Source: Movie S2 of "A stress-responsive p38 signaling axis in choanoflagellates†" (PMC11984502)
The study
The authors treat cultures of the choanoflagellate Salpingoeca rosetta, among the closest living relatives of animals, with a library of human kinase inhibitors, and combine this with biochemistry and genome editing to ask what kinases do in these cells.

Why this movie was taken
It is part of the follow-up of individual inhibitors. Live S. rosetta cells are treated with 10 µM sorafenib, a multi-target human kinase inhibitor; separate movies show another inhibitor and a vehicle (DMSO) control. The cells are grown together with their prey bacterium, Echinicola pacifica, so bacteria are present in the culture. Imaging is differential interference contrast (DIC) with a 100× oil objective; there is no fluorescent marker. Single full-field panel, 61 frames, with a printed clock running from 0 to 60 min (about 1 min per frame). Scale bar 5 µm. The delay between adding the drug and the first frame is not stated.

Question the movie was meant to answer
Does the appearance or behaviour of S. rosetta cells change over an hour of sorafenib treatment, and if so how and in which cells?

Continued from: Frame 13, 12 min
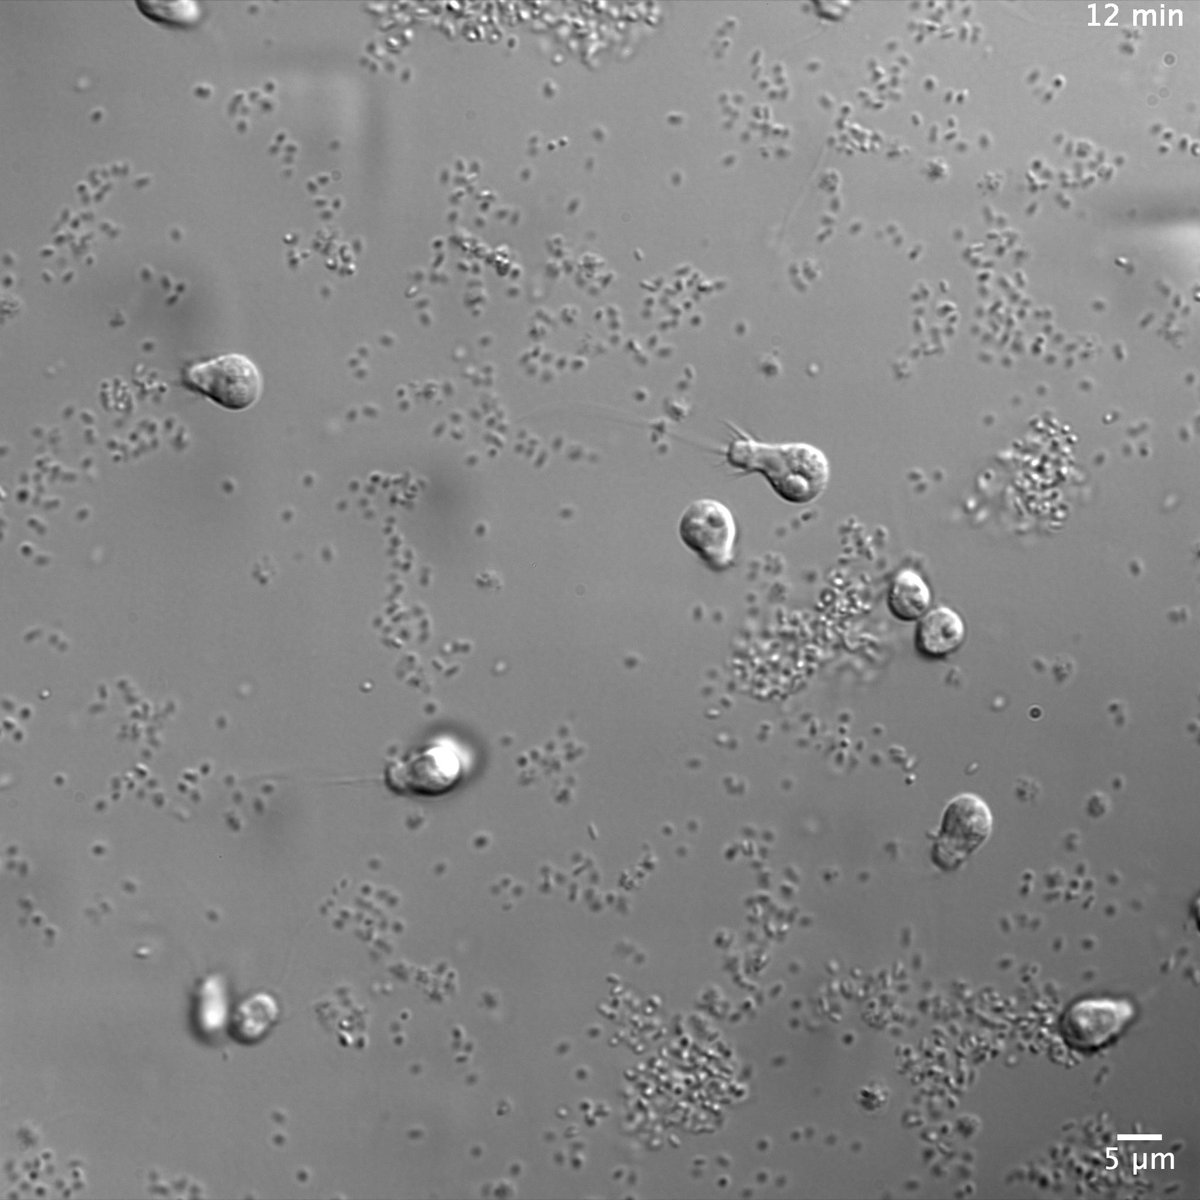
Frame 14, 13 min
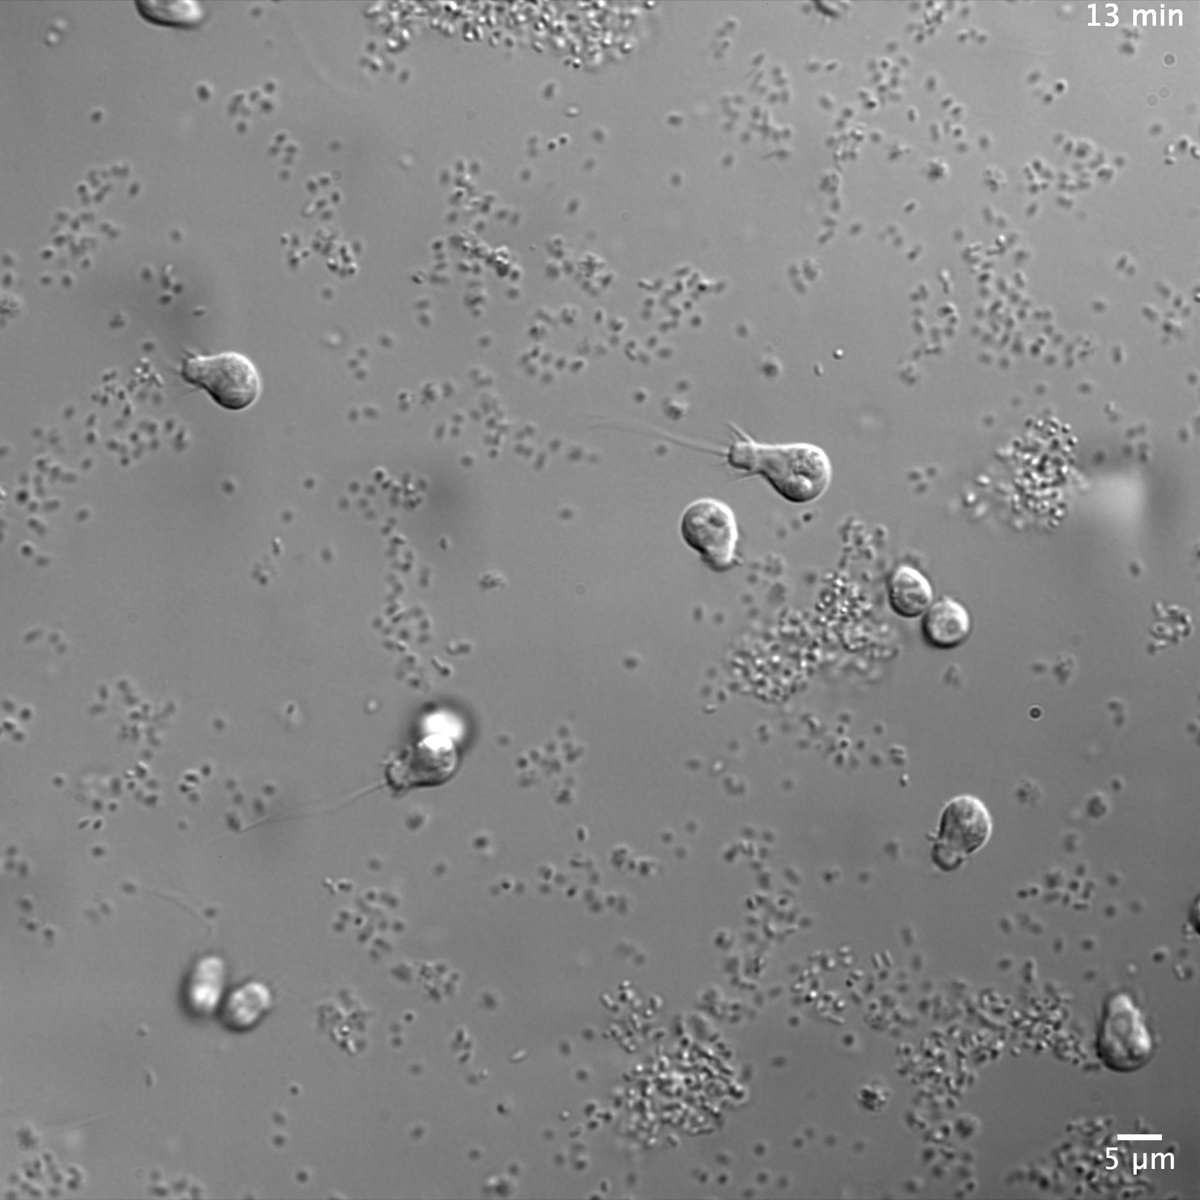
The settled cells are keeping their necks, and the shape is spreading slowly to neighbours while swimming-type turns continue. In the pivoting pair, the out-of-focus partner has swung clear of the necked cell, which shows that cell side-on. It still has a blunt neck, short collar processes and a flagellum about 18 µm long, so its neck was not produced by overlap with its partner.

The upper-left cell, pear-shaped before, now has a better-defined neck with processes splayed at its tip and is slightly longer overall. The cell beside the flask has a small knob at its tapered pole and has lengthened in each of the last three minutes, from about 7 to nearly 9 µm; a steady gain like that favours cortical narrowing around the apical end over a chance roll. The flask and the isolated cell are essentially unchanged.

The lower-right cell has turned about a quarter circle, probably by flagellar force. Long, gently curved flagella in the flask and the pivoting pair could mean weak or intermittent beating under sorafenib, but single exposures cannot show this.

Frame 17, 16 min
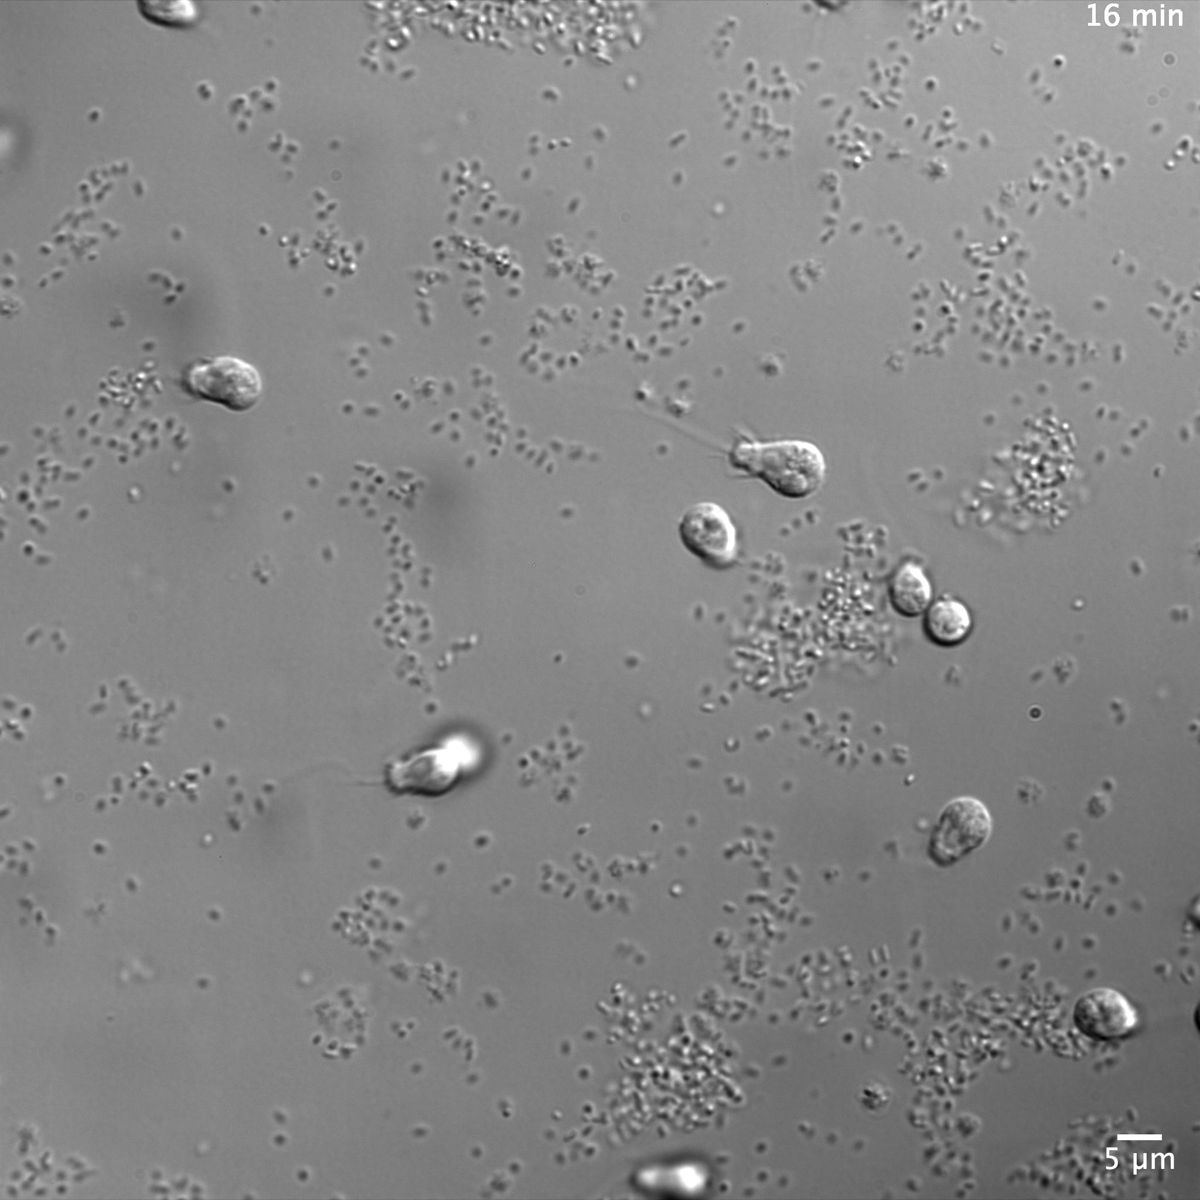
The necks are changing in both directions rather than spreading, so my 13-minute reading of a slow spread now looks wrong. The cell beside the flask is longest at 14 minutes, about 9 µm with a clear apical knob, then loses the knob within the next minute or two and becomes an ovoid about 8 µm long with only a tiny process at the pole. The flask has begun to shorten with a shallower waist, and the isolated cell's blunt neck has merged into a broad taper, while the upper-left cell keeps its neck. Cortical relaxation could draw cytoplasm back into the body, but slow rolling could also hide a neck. The lower-right cell appears round and end-on at 14 minutes, then settles side-on as an ovoid. The pivoting pair holds still until the last minute, then swings its necked cell nearly lengthwise, with the out-of-focus partner behind its base.

That cell's flagellum takes a different curve each minute, so it is moving rather than stiff or permanently paused, though beat rate cannot be judged. The lower-left pair left within a minute; streaked bodies then crossed the field fast enough to smear during the exposure, and others reached its lower edge. Some cells therefore still swim vigorously under sorafenib, and in-focus cells remain intact.

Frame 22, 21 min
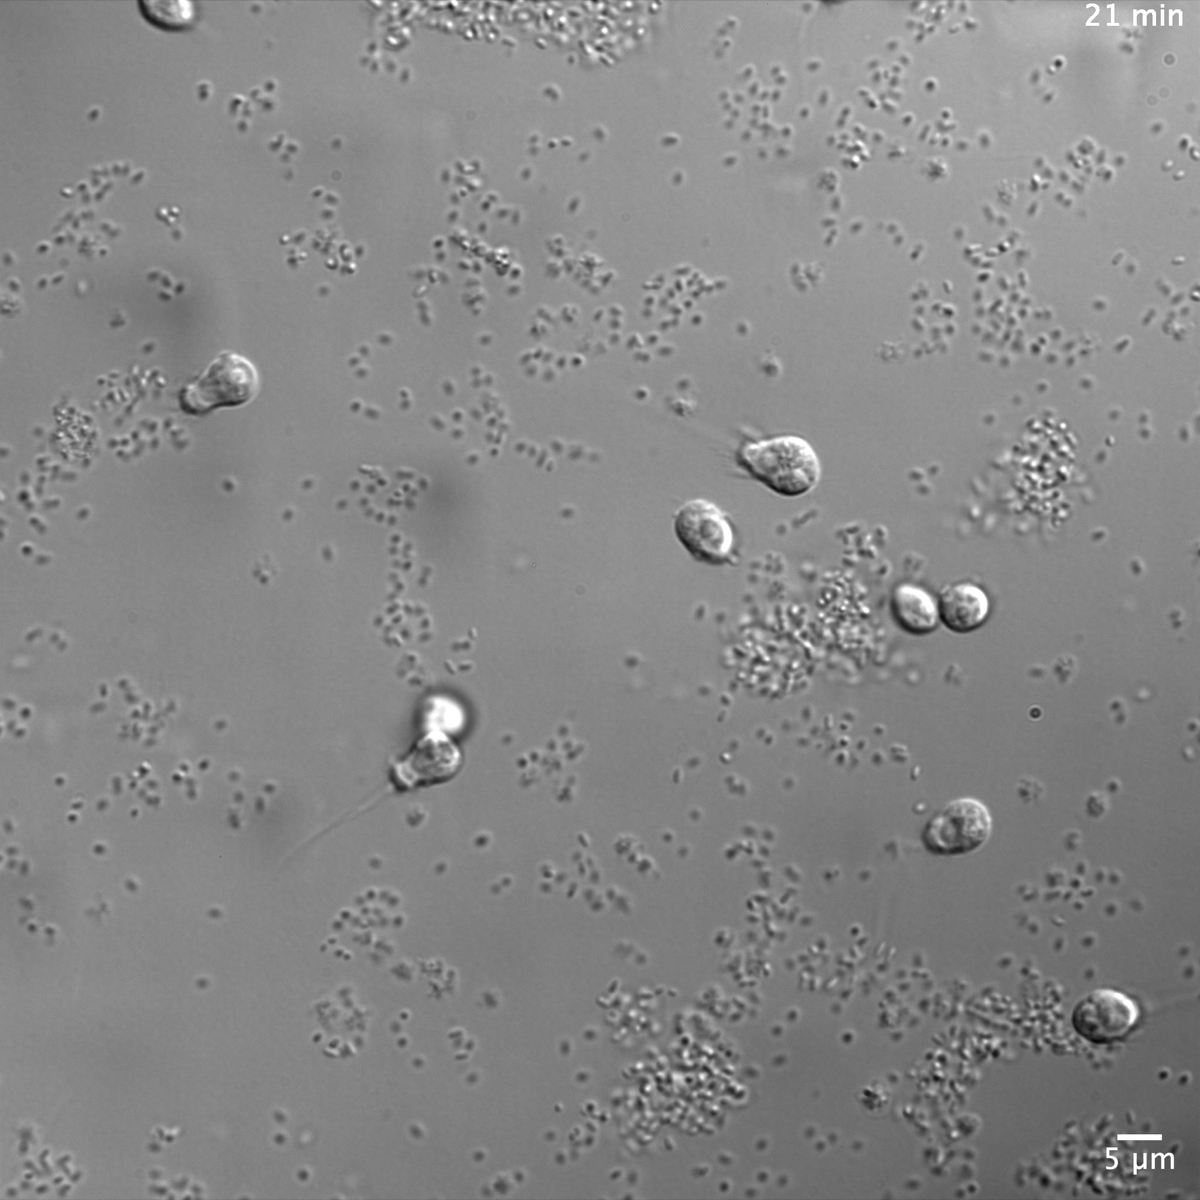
The necks are reversible and each cell is on its own course. The vacuole-bearing flask shortens gradually, from about 10–11 to 9 µm, into a broad pear, while its collar processes and flagellum stay side-on. That steady view makes real relaxation likelier than rolling, probably as cortical tension eases and cytoplasm returns to the body. The upper-left cell's apical end swings downward early on, then a long blunt neck stands out from a rounder body, although the turn may have exposed some of it.

A second kind of protrusion now appears: short, hair-thin processes stand on the body of the cell beside the flask, away from its apical stalk, by 20–21 minutes, and faint ones edge the flask's base. Their position rules out collar microvilli, so they are probably filopodia; *S. rosetta* carries posterior filopodia in electron micrographs from other work (PMC6481868). Growth and coming into focus cannot be separated yet.

The pivoting pair swings back mostly within the first minute, then holds; its necked cell has a sharply marked waist. The right-hand pair rotates slowly, then turns as a unit in the last minute. Smeared bodies crossed the field several times, so swimming persists. In-focus cells remain intact.

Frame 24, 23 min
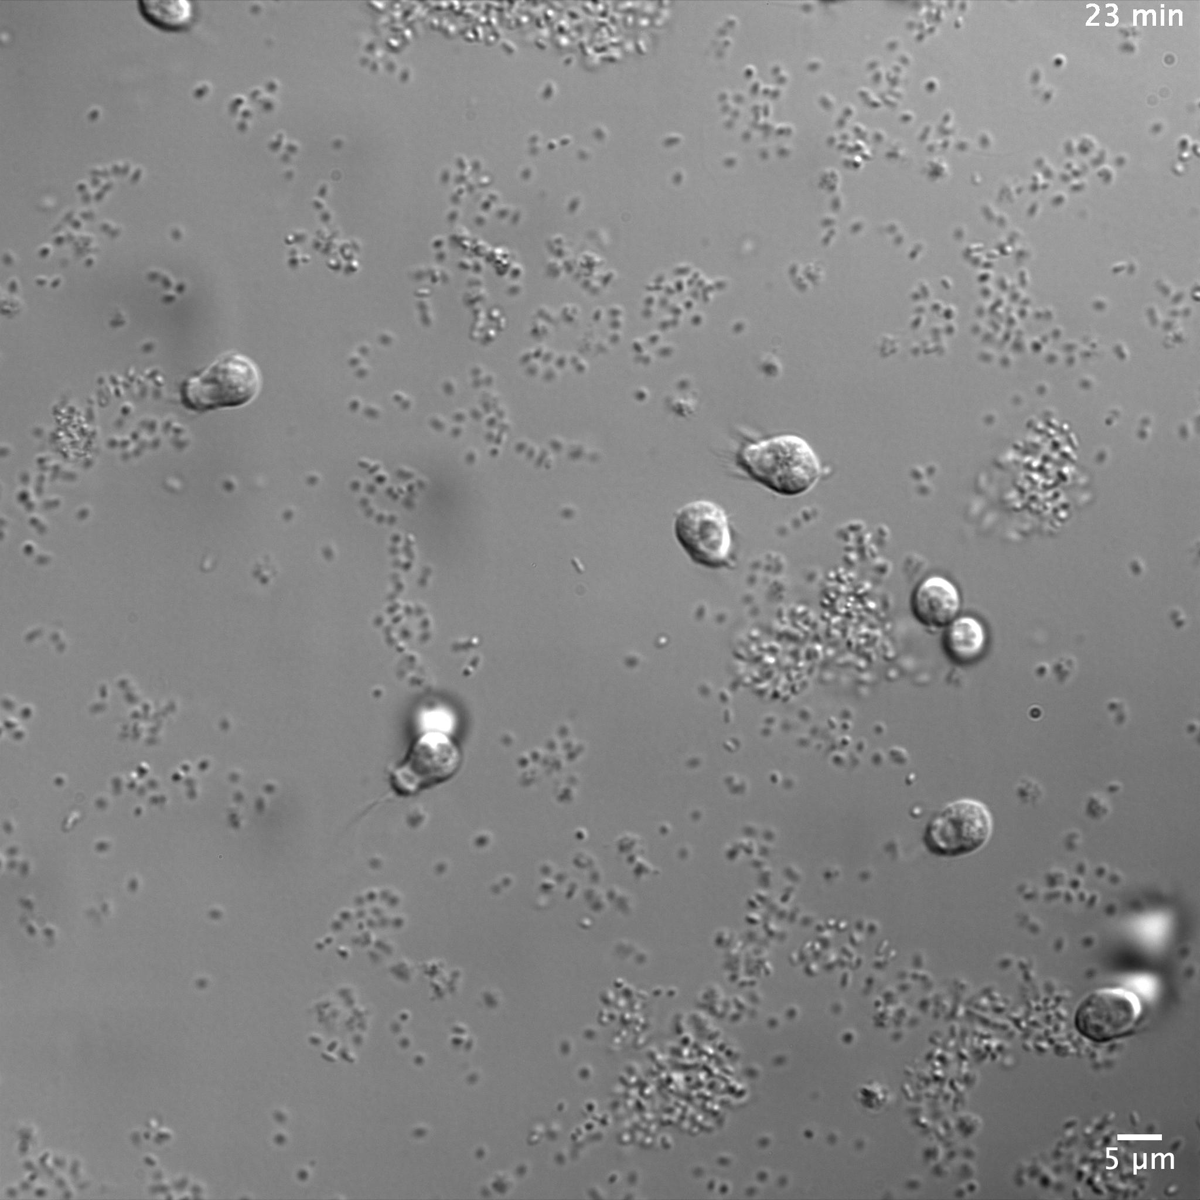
The settled cells mostly hold their shapes, so the slow changes of the last few minutes have nearly paused. The former flask remains a broad pear with its collar processes still side-on, showing no return to its earlier length, and the isolated cell keeps its broad taper. The hair-thin body processes persist: short ones still stand on the cell beside the flask and faint ones at the flask's base, so they are more than a single-frame flicker. The pivoting pair's necked cell keeps its waist while its flagellum changes curve each minute, so a cell can hold a neck, probably on a stable actin cortex, while its flagellum stays active. The upper-left cell's neck persists but merges more smoothly into the body, through slight relaxation or a roll.

The right-hand pair's axis turns by a little over half a right angle within the first minute, then holds, its cells still touching as one tips out of focus; this favours real attachment. Smeared swimmers cross at 22 minutes, and two blurred bodies lie over or beside the lower-right cell at 23, so vigorous swimming continues under sorafenib. In-focus cells show no lysis or blebbing.

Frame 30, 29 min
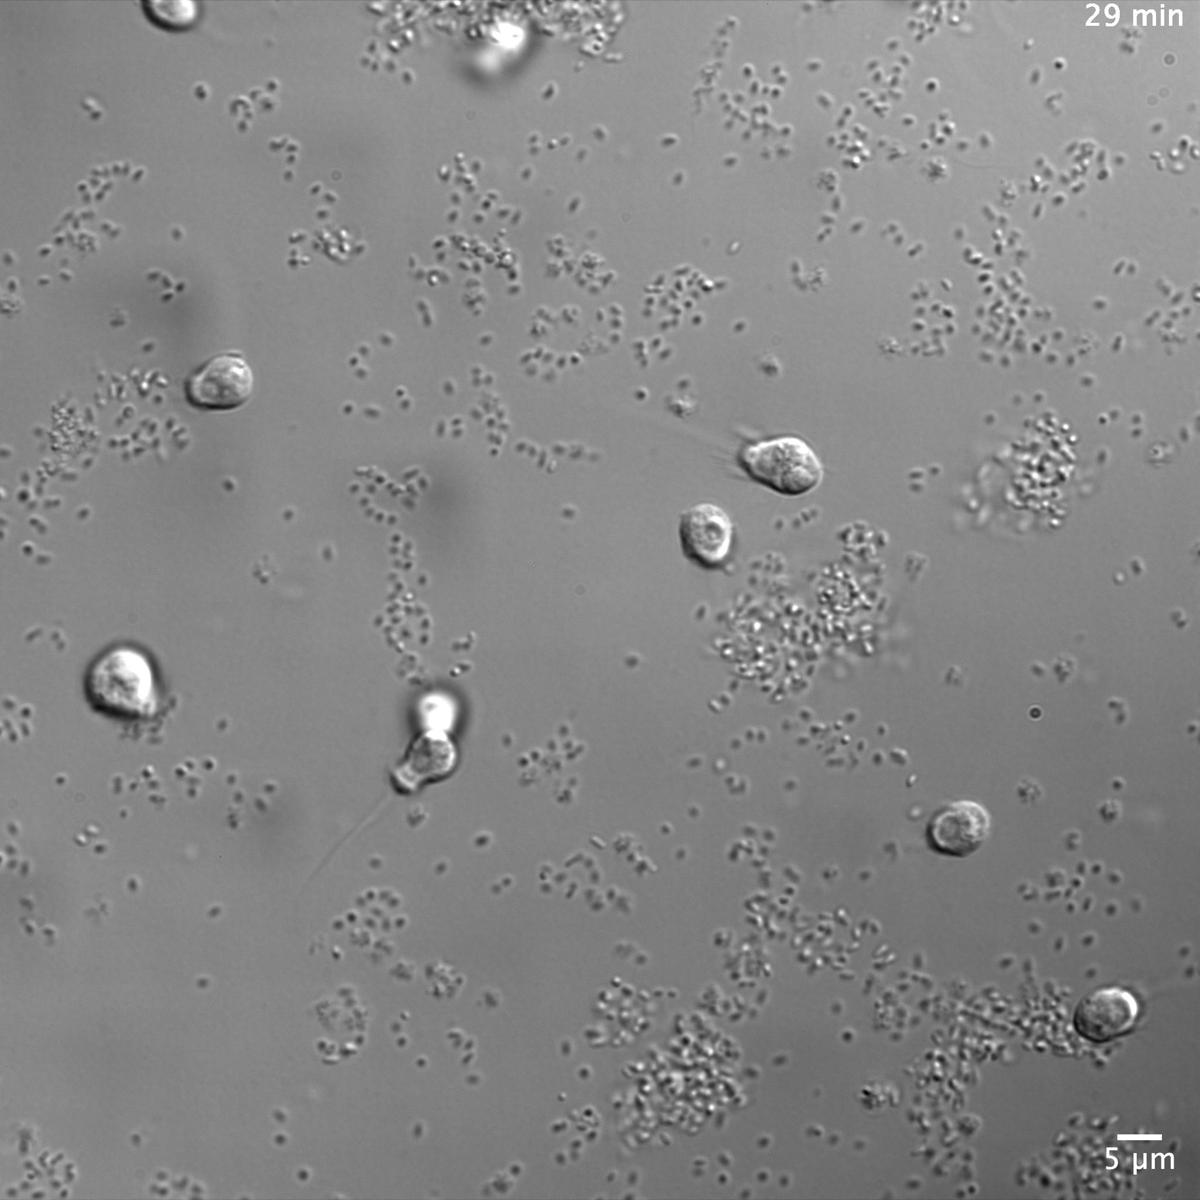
The settled cells mostly relax further toward rounded shapes, while attached and free cells keep swimming. The upper-left cell's neck shortens within the first few minutes and stays a short, broad pole, so the slow shape changes had not really paused at 23 minutes. Cytoplasm returning to the body as cortical tension eases would explain this, though some rolling is possible. The isolated cell also becomes rounder, and the cell beside the flask shortens from about 9 to 8 µm after 25 minutes while keeping its tiny apical stalk. The former flask stays near 9 µm, with fine processes still at its base, so the probable filopodia outlast the relaxation. The pivoting pair's necked cell keeps its waist and long flagellum, so relaxation is not universal.

The right-hand pair takes a new orientation at each of the next three minutes, with its cells always touching, then is gone by 27 minutes. Turning as a unit strengthens the case for physical attachment; it probably swam off.

Smeared swimmers cross at 26 and 27 minutes, and a large cell with adjacent rods arrives at the left by 29. Sorafenib has thus abolished neither swimming nor flagella, and in-focus cells remain intact.

